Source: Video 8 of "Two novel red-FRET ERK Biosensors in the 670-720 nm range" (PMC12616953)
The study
The authors build red/far-red FRET sensors of ERK kinase activity (REKAR67, REKAR76) and compare them with the CFP/YFP sensor EKAREN4 in living MCF-10A human mammary epithelial cells.

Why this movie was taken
It belongs to the control experiments with REKAR76-T/A, a mutant sensor whose ERK-target threonine is replaced by alanine. The cells express both REKAR76-T/A and the unmutated EKAREN4; this movie shows only the EKAREN4 channel. Both sensors are localized to the nucleus. Single panel, pseudo-coloured by the CFP/YFP ratio (colour bar 0.24 to 0.93): white means low FRET (low ERK activity), orange to red means high FRET (high ERK activity). EGF (100 ng/mL, activates ERK) is added at about 30 min; the MEK inhibitor PD-0325901 and the EGFR inhibitor gefitinib ("PD/Gef", 500 nM each) at about 2.5 h. Labels at top right mark the additions. Images were taken every 6 min; the printed clock runs from 0.0 to 8.1 h. Scale bar probably 100 µm (the value given for the related figure).

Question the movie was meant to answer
Does the EKAREN4 signal in these cells change after each addition, in which direction, how soon and for how long, and do cells differ?

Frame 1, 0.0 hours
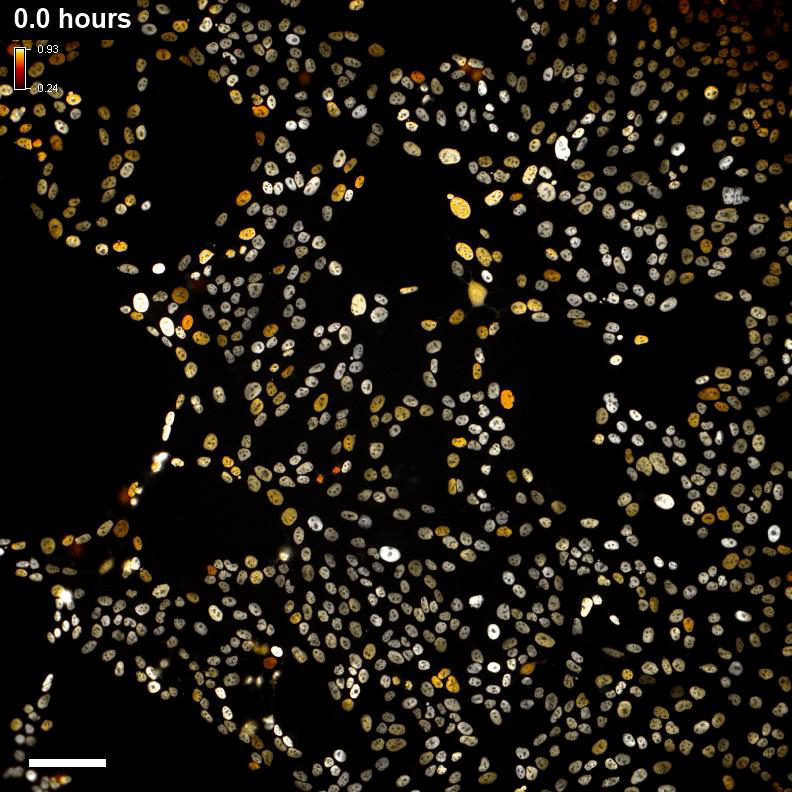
These MCF-10A mammary epithelial cells carry EGFR at their surface, and EGF binding normally activates Ras, Raf and MEK, which phosphorylates ERK so that part of the ERK pool enters the nucleus. There ERK phosphorylates EKAREN4 on its substrate threonine; the sensor folds as its binding domain grips the phosphosite, bringing CFP and YFP together, and phosphatases reverse this. The CFP/YFP ratio therefore falls as ERK activity rises, reporting the balance of kinase and phosphatase. The experiment will drive this pathway with EGF, then block it at EGFR and MEK. Because the same cells also carry the non-phosphorylatable REKAR76-T/A, EKAREN4 serves as the witness that ERK really responded.

Before any addition, the cells sit in epithelial sheets and strands around open gaps, and ERK activity is mostly low: most nuclei hold the sensor in its low-FRET state. The sensor is nuclear and excluded from dark spots that are probably nucleoli. A scattered minority shows higher FRET, often beside quiet neighbours, which probably reflects sporadic basal ERK pulses, known from other MCF-10A work, though a single frame cannot separate pulses from stable differences in sensor baseline. Cells in the crowded upper-right corner read higher as a group, possibly through uneven illumination rather than shared signalling.

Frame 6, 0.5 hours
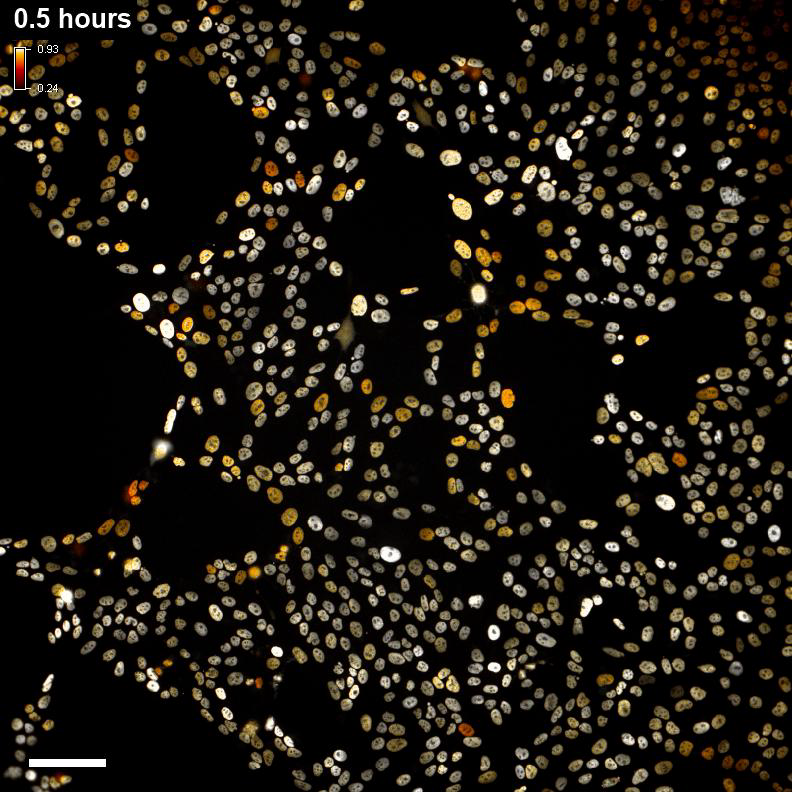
These MCF-10A cells run the pathway on their own, because no EGF label has appeared and most nuclei keep the sensor in its low-FRET state. Single cells nevertheless switch state within the half hour: about 27 of 734 tracked nuclei rise and 22 fall, including nuclei near the large upper-left gap that lose high FRET while quiet neighbours gain it. This favours sporadic ERK pulses, raised earlier as one possibility, for these cells. The crowded upper-right corner stays high throughout, which still fits a stable offset.

Some cells also appear to enter mitosis. They lose the nuclear confinement of the sensor, which fills a spindle-shaped cell body, as after nuclear envelope breakdown, and two of them round up. The one in the central strand rounds at mildly raised FRET and falls to low FRET by 0.5 h. Nuclei next to both rounding cells rise, in one place as a small cluster. Neighbours may be receiving a local cue: EGFR signalling is known to carry ERK waves outward from apoptotic MCF-10A cells (PMC11308913), but these cells look mitotic rather than dying, and coincidence is not excluded.

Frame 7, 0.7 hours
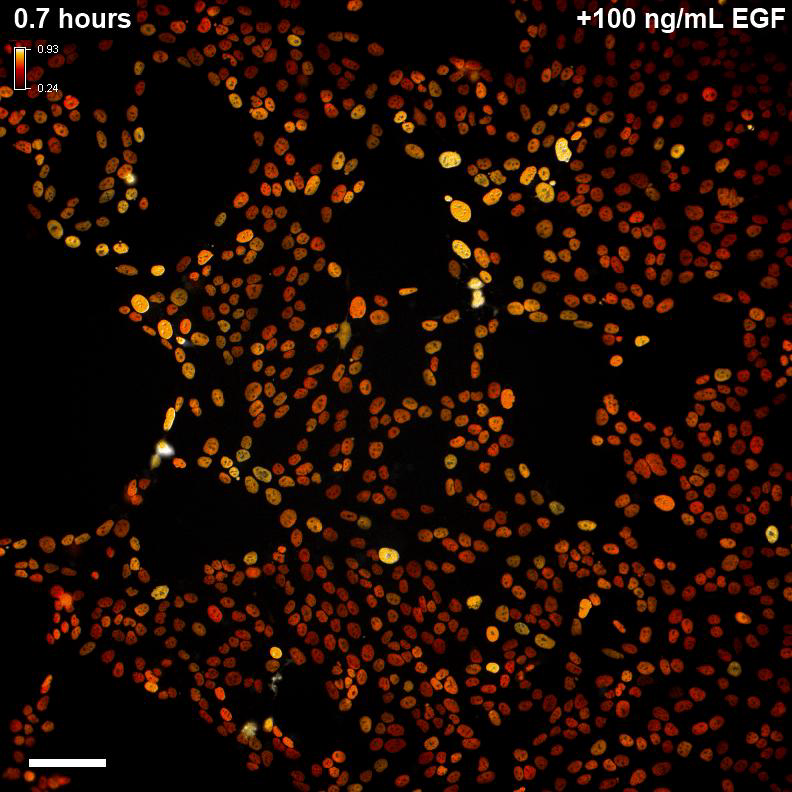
EGF has switched on the ERK pathway in almost the whole population. Within about 12 minutes, nearly all nuclei move from the low-FRET to the high-FRET state, in sheets and strands alike and with no spreading front. This dose probably saturates EGFR on all cells at once, so the Ras-Raf-MEK cascade delivers active ERK to the nucleus faster than phosphatases can reset EKAREN4. The previously sporadic high nuclei no longer stand out, which shows that basal activity used only part of the sensor's range.

Amplitude differs between cells. The dense sheets reach the highest FRET, while several large nuclei bordering gaps shift less, perhaps through weaker ERK activation or a different sensor baseline. The crowded upper-right corner remains higher than its surroundings, still consistent with an offset.

The rounded cell in the central strand now appears as two adjoining bodies, supporting mitosis. It stays at low FRET, so mitotic cells may respond poorly, though rounding and dispersed sensor could distort the ratio.

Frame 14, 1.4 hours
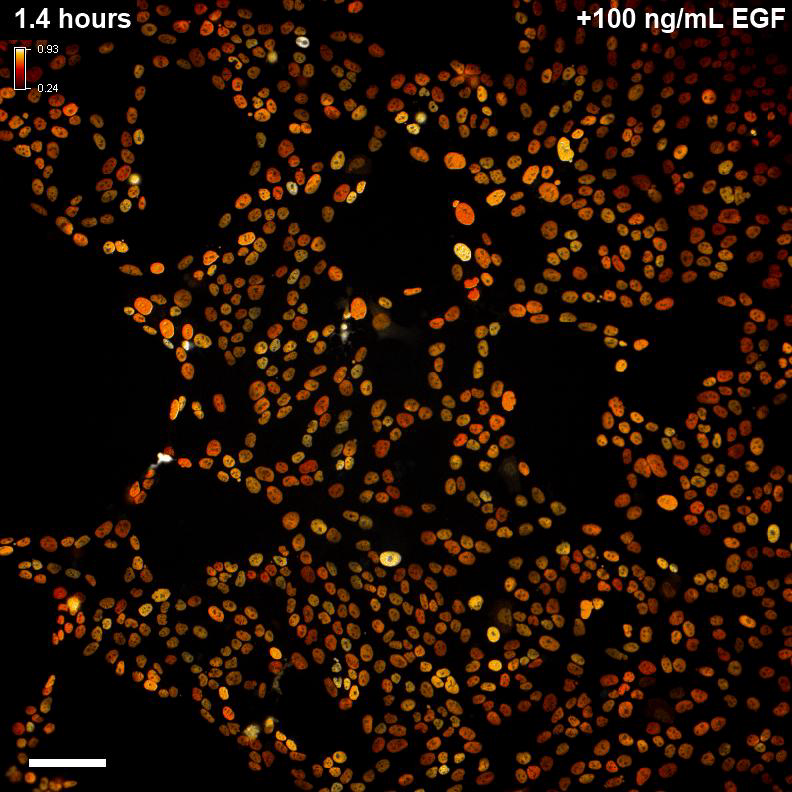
ERK output peaks and then partly adapts although EGF is still present. FRET climbs a little further to its maximum at about 0.8 to 0.9 h, then from about 1.0 h most nuclei slide back gradually. The sheets fall to an intermediate level, with a typical CFP/YFP ratio of about 0.64 at the peak and 0.74 by 1.4 h, still well below the pre-EGF value of about 0.92. Receptor internalisation, ERK feedback onto SOS and Raf, and induced DUSP phosphatases probably drive this.

Cells adapt unevenly: nuclei in the sheets now range from near-low to high. Most of the large nuclei bordering gaps gain FRET between 0.7 and 0.8 h and then start to decline with the rest, and only a few hold their level to 1.4 h. Their smaller response noted earlier was therefore mostly a delay of about one image. The upper-right corner stays high, again suggesting an offset.

The dividing central-strand cell yields two small high-FRET nuclei, so its daughters report ERK activity on mitotic exit. The spindle-shaped cell at the edge of the central sheet also divides: it rounds at intermediate FRET by 1.0 h, falls to low FRET by 1.1 h and splits into compact low-FRET bodies from 1.2 h.

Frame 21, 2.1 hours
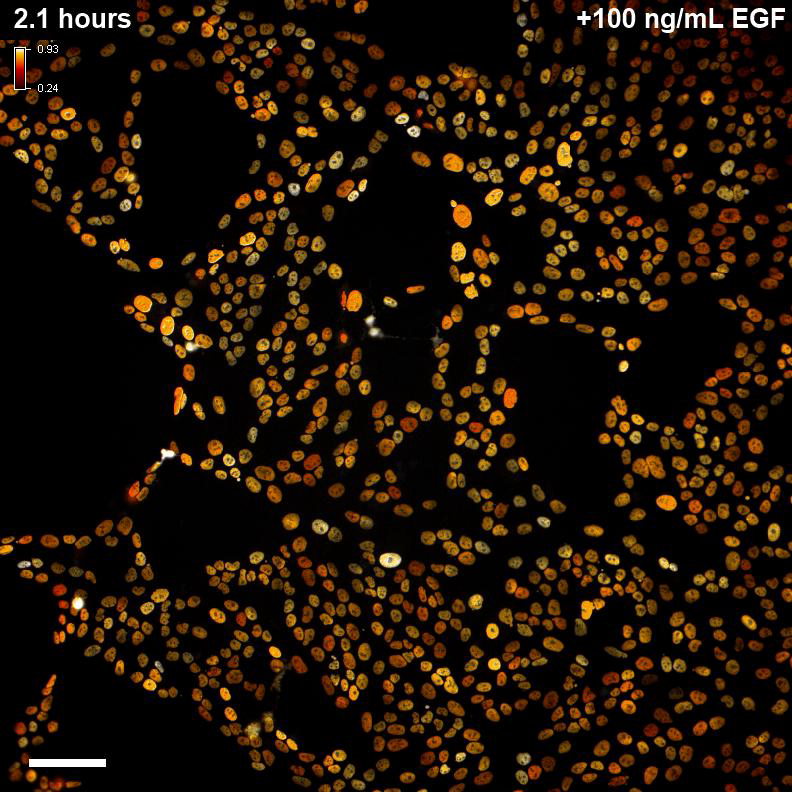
ERK output keeps adapting with EGF still present and no inhibitor yet added. Most nuclei drift further toward the low-FRET state, mainly before about 1.9 h, then change little, as if kinase and phosphatase activity were settling into a lower balance. The large gap-bordering nuclei decline too, so their response was delayed rather than permanently sustained. Scattered nuclei in the sheets remain high beside quieter neighbours, which could reflect uneven feedback or renewed pulses. The upper-right corner also falls but stays relatively high, consistent with an offset on a responsive population.

A cell in the central gap divides. The sensor spreads from its nucleus through the cell, as after nuclear envelope breakdown; the cell retracts along a long thin process, rounds at intermediate FRET (ratio about 0.86, below the FRET of most neighbours), falls to low FRET at 2.0 h and becomes two compact bodies at 2.1 h, about 40 minutes after the spread. Losing FRET while EGF is still present suggests that ERK drive weakens in mitosis; ERK is known to shut off just before mitosis in zebrafish embryos (PMC7615346). Beside it, the daughters of the earlier division reach high FRET from about 1.5 to 1.6 h.

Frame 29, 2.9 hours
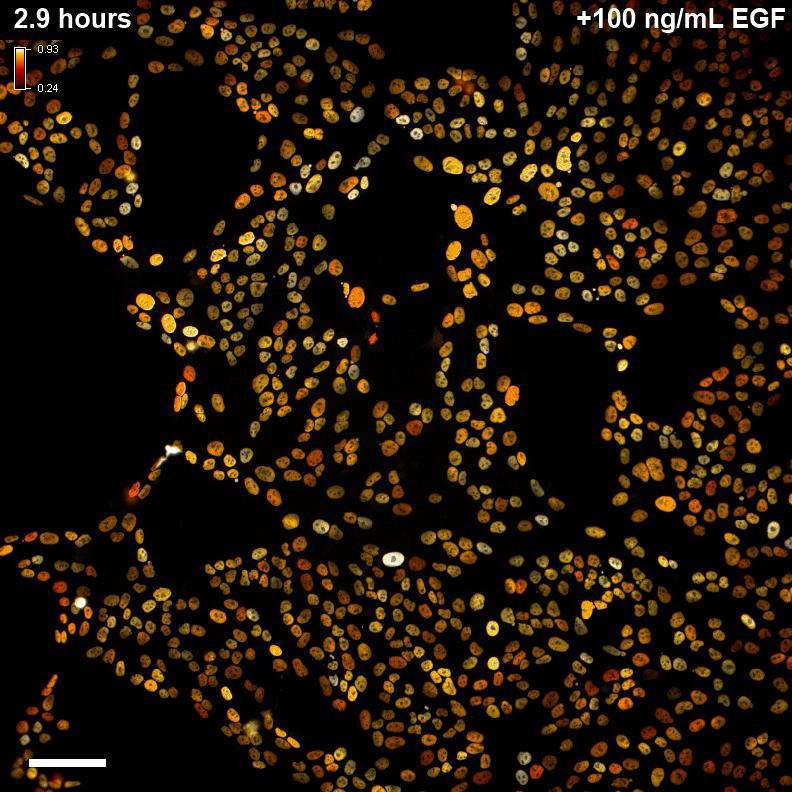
ERK output keeps easing down under continued EGF, as many sheet nuclei drift slightly further toward low FRET between 2.1 and 2.9 h. The drift is small and gradual. The inhibitor label has not yet appeared although addition was expected near 2.5 h, so I read this as slow adaptation rather than MEK/EGFR block, which should make FRET fall more steeply. Scattered nuclei stay high, and the upper-right corner still reads relatively high.

The central-gap cell completes its division. Its two daughters remain at low FRET until about 2.3 h, turn intermediate at 2.4 h and reach high FRET by 2.5 h (ratio about 0.70, well beyond their adapted neighbours), separating as compact nuclei. The thin process between them and the opposite strand fades from view, as expected if the sensor returns to re-formed nuclei, while its far end stays behind as a dim remnant. EGF could reactivate ERK on mitotic exit, or sensor relocalisation could produce the rise. Beside them, the two earlier high-FRET bodies fall back over this interval, suggesting that the post-mitotic rise is transient.

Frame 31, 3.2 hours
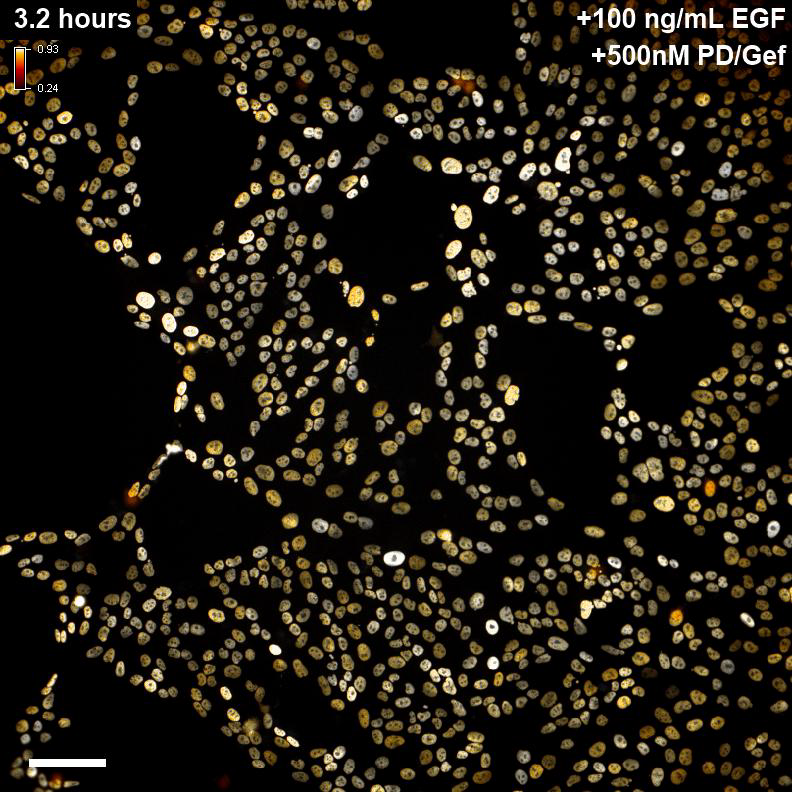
The inhibitors have shut off ERK output across the population. PD-0325901 blocks MEK and gefitinib blocks EGFR, so ERK is no longer re-phosphorylated, and nuclear phosphatases strip EKAREN4 within minutes. FRET is already partly down when the PD/Gef label first shows at 3.1 h, and by 3.2 h nearly all nuclei are in or close to the low-FRET state, with no spreading front. This steep fall supports reading the earlier slow drift as adaptation, and places the addition near 3.0 h, about 2.5 h after EGF.

Scattered high nuclei in the sheets fall too, so most of their signal required MEK/EGFR activity. The two central-gap daughters decline but lag at an intermediate level, consistent with their higher starting point. Two isolated nuclei in the right-hand sheets still read high, but their signal blurs beyond the nuclear outline and hides the nucleolar spots from 3.1 h, so debris or a dead cell lying over them probably adds to it, rather than ERK. The upper-right corner falls yet remains relatively high, strengthening the case for an offset there.

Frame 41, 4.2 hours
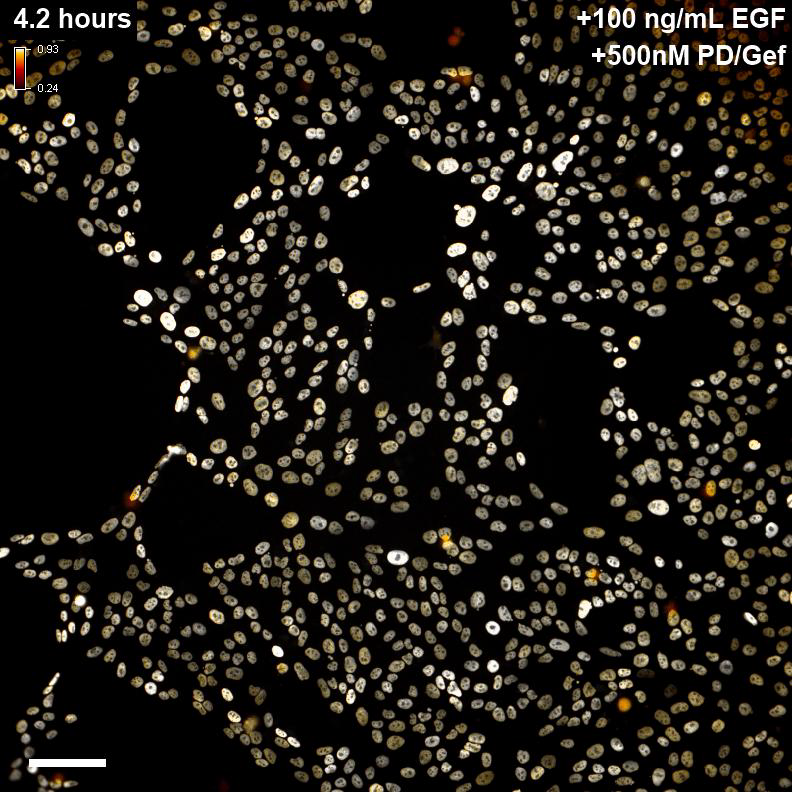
The inhibitors finish clearing ERK output and hold it down, with no population-wide rebound for about an hour. The intermediate signal left at 3.2 h is almost gone by 3.4 h, when the typical ratio is back at its pre-EGF value, then stays flat to 4.2 h. Dephosphorylation of EKAREN4 is therefore mostly complete within roughly 20 to 30 minutes of addition, and EGF still in the medium cannot re-drive a pathway blocked at two levels. Sheet and gap-bordering nuclei become more uniform, and scattered pulses largely disappear. The two central-gap daughters also reach low FRET, so their lag was slower decay rather than resistance.

The upper-right corner and right margin remain relatively high at this plateau, the corner at the same ratio as before EGF, strongly favouring a position-dependent offset.

The two isolated right-hand nuclei keep their outlines while a dim high-ratio haze shifts against them. The nucleus that the haze partly uncovers reads low underneath, so its cell survives and its ERK is off; the other stays covered.

In the lower-right sheet one nucleus loses its nucleolar spots by 4.0 h and rounds into a smooth body at raised FRET, probably a cell entering mitosis under the block.

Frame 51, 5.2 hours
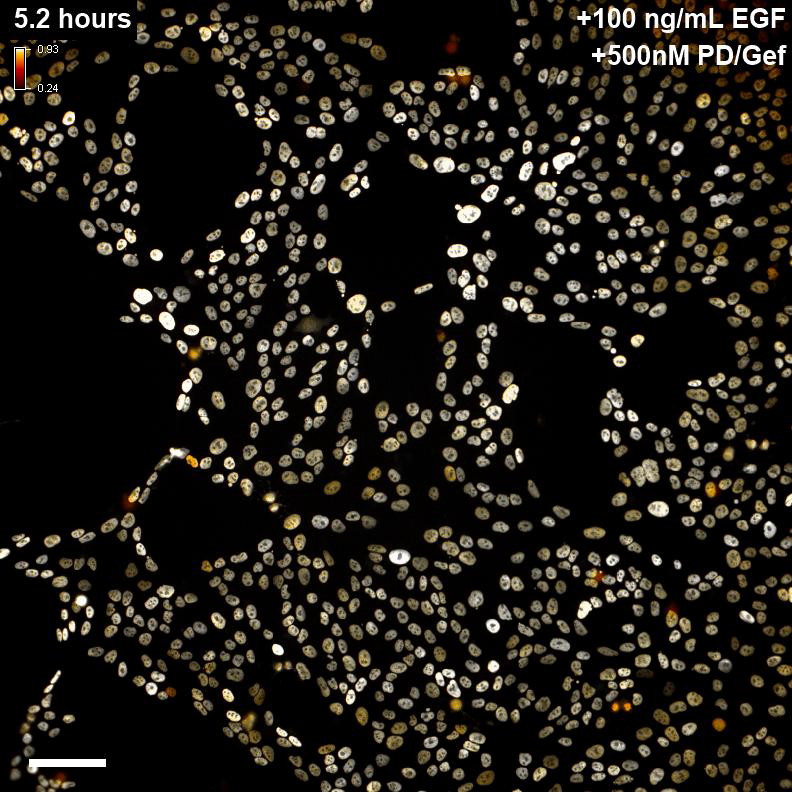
The double block still holds ERK output down: about two hours after inhibition most nuclei remain in the low-FRET state, with no population rebound or renewed scattered pulses, and the upper-right offset persists.

Cells nevertheless keep dividing, and they bring FRET up while ERK is blocked. In the upper-right sheet one nucleus loses its dark nucleolar spots and rises to high FRET by 4.4 h. It rounds by 4.7 h, falls back by 4.9 h and splits into two bodies by 5.0 h. Cells at the right margin, beside the lower-left gap and in the lower-left sheet follow a similar course. The rounded cell in the lower-right sheet pales from 4.6 h, is two pale bodies by 4.8 h, and its daughters rise to high FRET by 5.2 h.

This timing fits a mitotic kinase, probably CDK1, phosphorylating the sensor until it is switched off at anaphase. In zebrafish, an EKAR-type sensor keeps its M-phase signal under MEK inhibition, which was attributed to CDK1 (PMC6337290). Such sensors were later redesigned to weaken CDK1 recognition (PMC7615346), probably including EKAREN4, so CDK1 remains a guess here. Rounding or dim signal could also distort the ratio. Rounded cells read a similar intermediate level here and under EGF, so the mitotic signal appears to depend little on ERK drive.

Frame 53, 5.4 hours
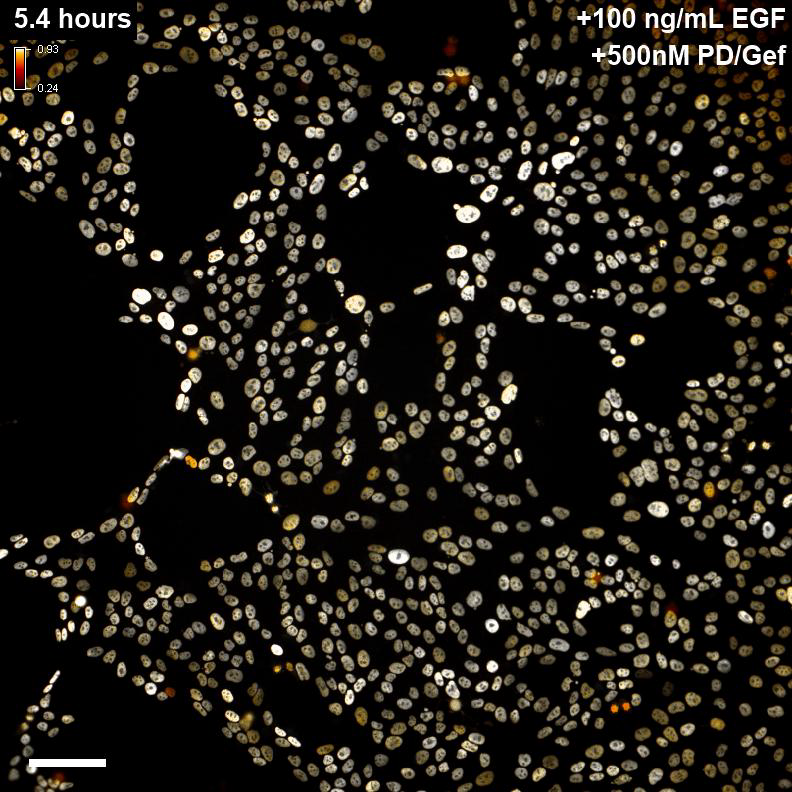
ERK output stays blocked across the sheets, with most nuclei still at low FRET, while individual cells continue through mitosis. In the strand left of the central gap, one cell has its sensor spread faintly through a broad body at 5.2 h. By 5.4 h it contracts into a compact, intermediate-FRET body with thin processes, probably retraction fibres, as expected for mitotic rounding after nuclear envelope breakdown. Two high-FRET bodies in the lower sheets fall by 5.4 h, fitting loss of a mitotic kinase signal, though neither has visibly split.

In the lower-left sheet, the two daughters of a cell that split near 5.0 h compact into small bodies and rise to high FRET, probably as new nuclei re-import the sensor. The lower-right daughters also rise a little further, to a ratio of about 0.77. Both rises happen despite the double block, so post-mitotic FRET does not need EGF-driven ERK; sensor relocalisation or another kinase could produce it.

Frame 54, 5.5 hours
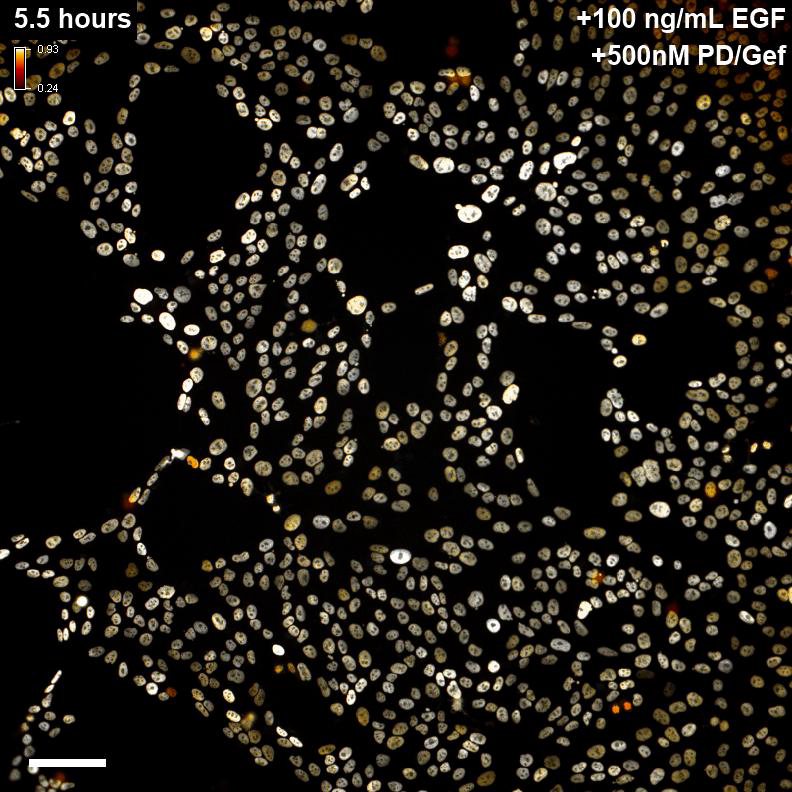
ERK output does not visibly change over these six minutes: the sheets stay at low FRET about 2.5 h after the double block, with no rebound or renewed pulses. MEK/EGFR inhibition therefore still outweighs the EGF in the medium.

The mitotic cell in the strand left of the central gap rounds a little further. Its thin processes shorten or fade, its sensor fills the body without nucleolar spots, and it keeps intermediate FRET without splitting. It is probably still before anaphase, so a mitotic kinase such as CDK1 could be holding the sensor partly phosphorylated, although rounding could also shift the ratio. In the lower sheets, one of the bodies that had lost high FRET looks paler and more elongated, perhaps entering anaphase, but one frame cannot confirm this.

The small lower-left pair and the lower-right pair both stay high, so their signal is stable over minutes and does not depend on ongoing MEK/EGFR activity.

